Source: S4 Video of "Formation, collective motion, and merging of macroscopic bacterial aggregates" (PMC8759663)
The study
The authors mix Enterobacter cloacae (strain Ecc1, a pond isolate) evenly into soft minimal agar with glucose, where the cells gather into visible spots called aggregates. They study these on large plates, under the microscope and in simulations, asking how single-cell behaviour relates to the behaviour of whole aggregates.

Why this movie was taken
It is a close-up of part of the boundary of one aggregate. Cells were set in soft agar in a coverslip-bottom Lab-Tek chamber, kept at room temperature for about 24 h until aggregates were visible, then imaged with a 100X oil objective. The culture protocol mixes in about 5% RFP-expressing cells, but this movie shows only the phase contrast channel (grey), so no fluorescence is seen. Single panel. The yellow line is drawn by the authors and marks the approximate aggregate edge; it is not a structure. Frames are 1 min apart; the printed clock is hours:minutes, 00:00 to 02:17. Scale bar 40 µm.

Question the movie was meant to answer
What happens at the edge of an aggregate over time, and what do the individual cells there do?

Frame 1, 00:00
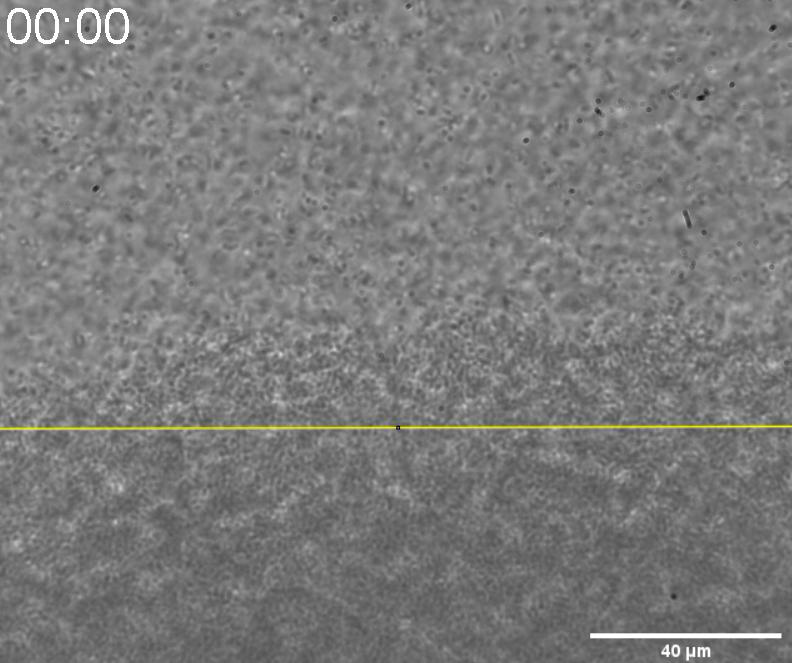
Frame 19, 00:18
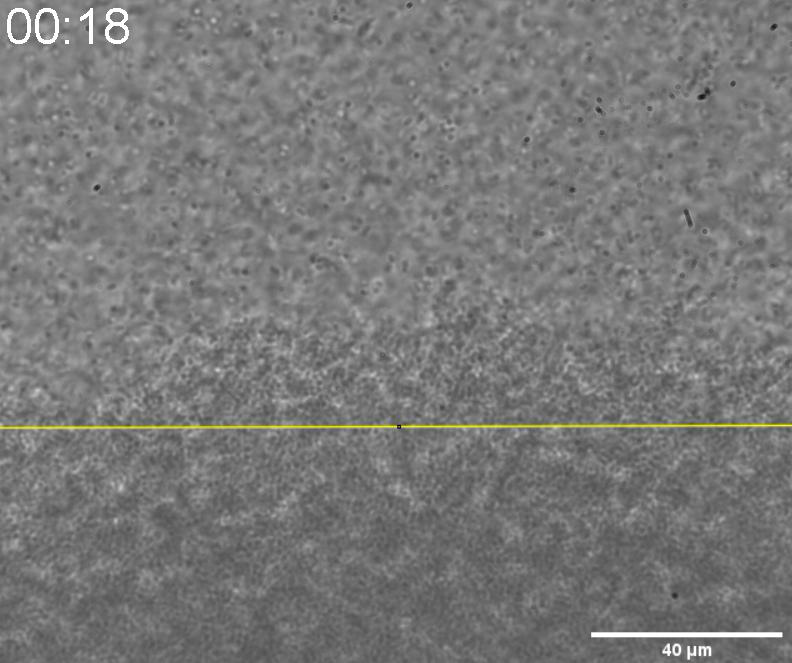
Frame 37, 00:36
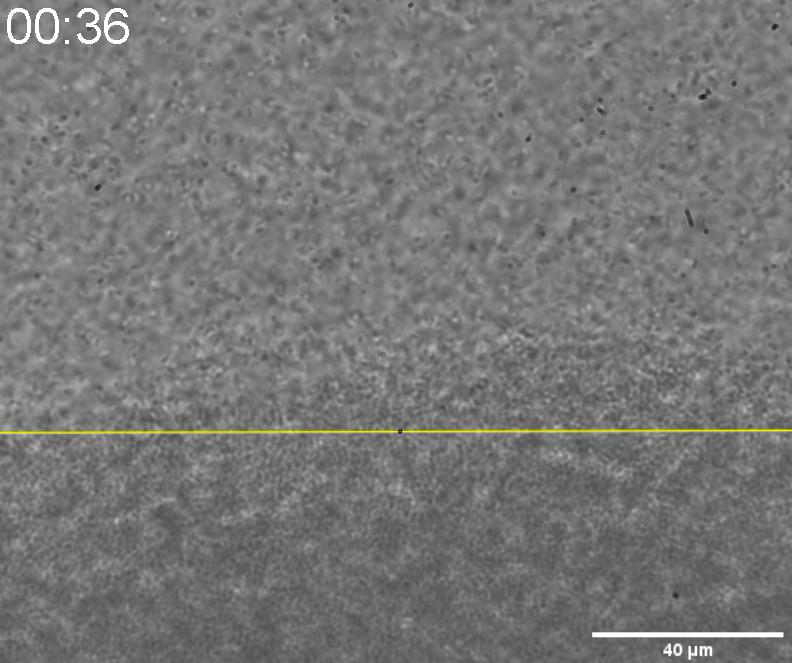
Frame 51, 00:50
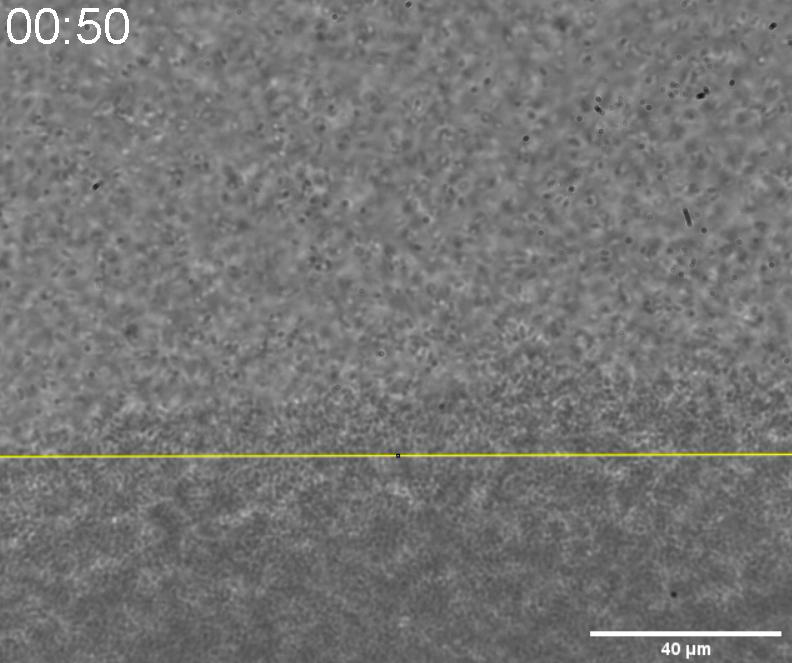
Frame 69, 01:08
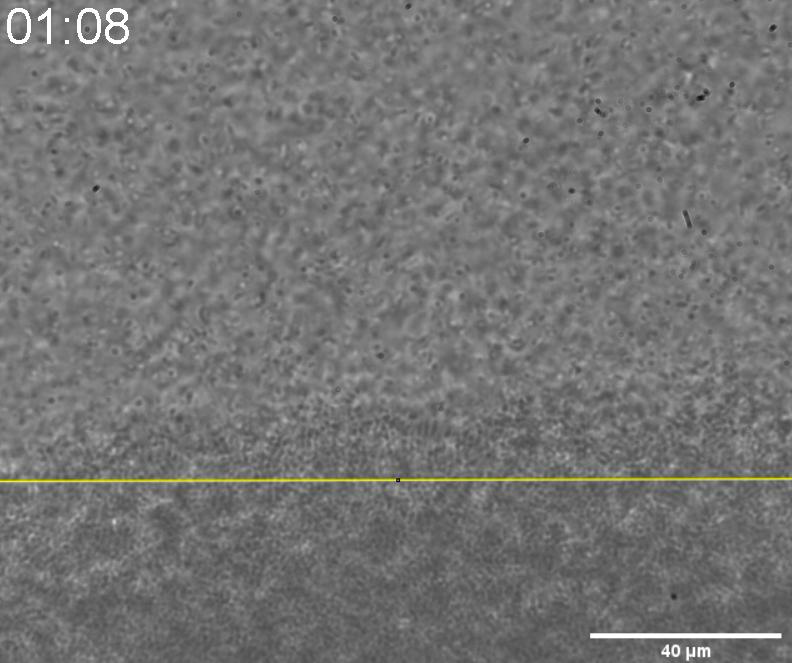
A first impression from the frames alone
A fringe about 20 µm wide keeps its width while moving into ground that was locked interior. At the start the crowded fringe extends about 20 µm beyond the line, and at the end about 22 µm in the middle, although the whole boundary has moved inward by about its own width. Cells keep their places until the edge is nearly on them. If cells came loose independently at random, the fringe would be expected to broaden. A steady width suggests a travelling front with a built-in length. Inference: the length could be set by penetration of oxygen, a nutrient or an attractant, or by contact with neighbours that have already come loose (unjamming).

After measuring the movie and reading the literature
Stuck bacteria come loose near the clump's edge
In one movie, as one side of a bacterial clump melts back over two hours, the belt between stuck and moving cells keeps about the same average width, and most cells deeper inside stay in place far longer than the authors' computer model assumes.

This rests on one movie of one aggregate edge in one focal plane. No second retreating edge, depth stack or oxygen measurement exists here, so neither repetition nor cause could be tested. The advancing edge in S3 did not show a steady width.

At this retreating edge, cells pass from locked to swimming in a belt that travels inward without widening on average. I registered the frames and measured how well each strip matched itself one minute later. Interior texture matches at about 0.95, outside at about 0.1. The median 20-80% width per time bin is 7.5-9.8 µm while the front moves 22.8 µm. Late minus early is +0.26 ± 1.24 µm, with 6 of 11 strips wider, and masking or pooling choices do not matter. Synthetic fronts show that broadening would be seen, and that widths are under-read by 25-35%, so the real mean is near 13 µm. Single strips, however, vary about 2- to 5-fold, and width rises weakly with speed. 'Keeps its width' is true of the average, not of each place.

The first reader's 20 µm came from a hand-drawn line that stands still for half an hour; by that measure the fringe goes from 23.5 to 13 and back to 21 µm, and much of it is still locked.

The argument against uniform random release is supported here. No deep tile-window turned mobile in ten minutes (0 of 11,422), against 52 of 1,983 within 12 µm of the front. That test could miss single cells being swapped, so I bounded turnover by long-lag correlation with implanted turnover as calibration: at most about 25% in 80 min, and nearly flat with depth beyond 12 µm. The authors' model uses a mean of 33 min, chosen without data, which leaves 8% in place after 80 min. A fixed gradient of independent release rates would need a belt of about 46 µm to match the front's path. A slow background release over hours is not excluded.

What sets the length is untested. Oxygen, attractant threshold, contact release or an edge sloping in depth could all give it.

The source reports recession and regained motility at the trailing edge; nothing I opened there gives width, mobility profile or dwell time. The nearest paper opened is the E. coli droplet study, where an immotile anoxic core is eroded from its periphery as oxygen returns. This is a new case of a known kind; what is left as new is a belt width and a bound on interior turnover.

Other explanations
(a) Spatially uniform random release, as in the authors' model (3 min fixed plus 30 min mean). It predicts 57%, 29% and 8% still immotile at 20, 40 and 80 min; the pixels retain at least about 95%, 87% and 75%. Against it also: no deep tile release (0 of 11,422). <5% for this interior at that rate. A much slower background release (hours) is not excluded and may explain part of the slow decay.

(b) Independent release with a fixed rate gradient in space. The front path fits a logarithm of time (rms 0.63 µm), but with L = 23 µm, which requires a belt of ~46 µm; belts of 9-14 µm fit the path poorly (rms 2.4-3.4). ~5%. A gradient that itself moves is the favoured family, not this rival.

(c) Aggregate edge sloping in depth, so free cells above or below dilute the correlation. A constant slope gives a constant apparent width. Cannot be tested with one focal plane; it may set the length but does not by itself remove fixed texture.

(d) Focus or stage drift. Jitter corrected, interior correlation stays 0.91-0.95; late disagreement with coverslip debris up to ~2.4 px, 0.5 µm. One early debris reading (-8.3 px) looks like a failed match. ~3%.

(e) Contact unjamming. Also gives edge-only release. The authors argue against jamming because motility loss is complete. Not separable here.

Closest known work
PMC12541401 (opened by passages) is the nearest: E. coli in droplets form an immotile anoxic core in a motile shell, and in small droplets the core is eroded from its periphery as oxygen re-enters, with oxygen measured. Same: immotile/motile coexistence, edge cells regaining motility, a shrinking core. Different: E. coli in buffer, millimetre droplets, ~300 µm motile annulus; the passages I read give no width for the locked-to-mobile belt. Left as new: a belt width and a bound on interior turnover in Enterobacter aggregates in agar, from one edge.

PMC8759663 (source, opened by passages and figures): same movie; recession reported, width and interior dwell not found.

PMC6098138 (opened by passages): E. cloacae aggregates of nearly immobilised cells form and later disintegrate; plate scale only.

PMC6448878 (abstract only): E. cloacae band speeds, not edges.

Mittal et al. 2003, motility of E. coli in chemotactic clusters (seen only in a reference list): a lead, not a test.

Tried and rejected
Raw unregistered correlations (striped by stage jitter). Subtracting the median image, which removes the fixed interior itself. Measuring the fringe from the authors' line (13-23 µm, depends on the line's lag). Counting single-cell departures at 1-min steps: implants found only 29-61% of the time, real events 0, 1 and 7 at three thresholds over 32 steps, so weak evidence. Local re-registration at long lags changes interior correlation by at most 0.03. S3 front width, too noisy. S5, too coarse. Could not be run: a second retreating edge, a z-stack, an oxygen or attractant measurement.

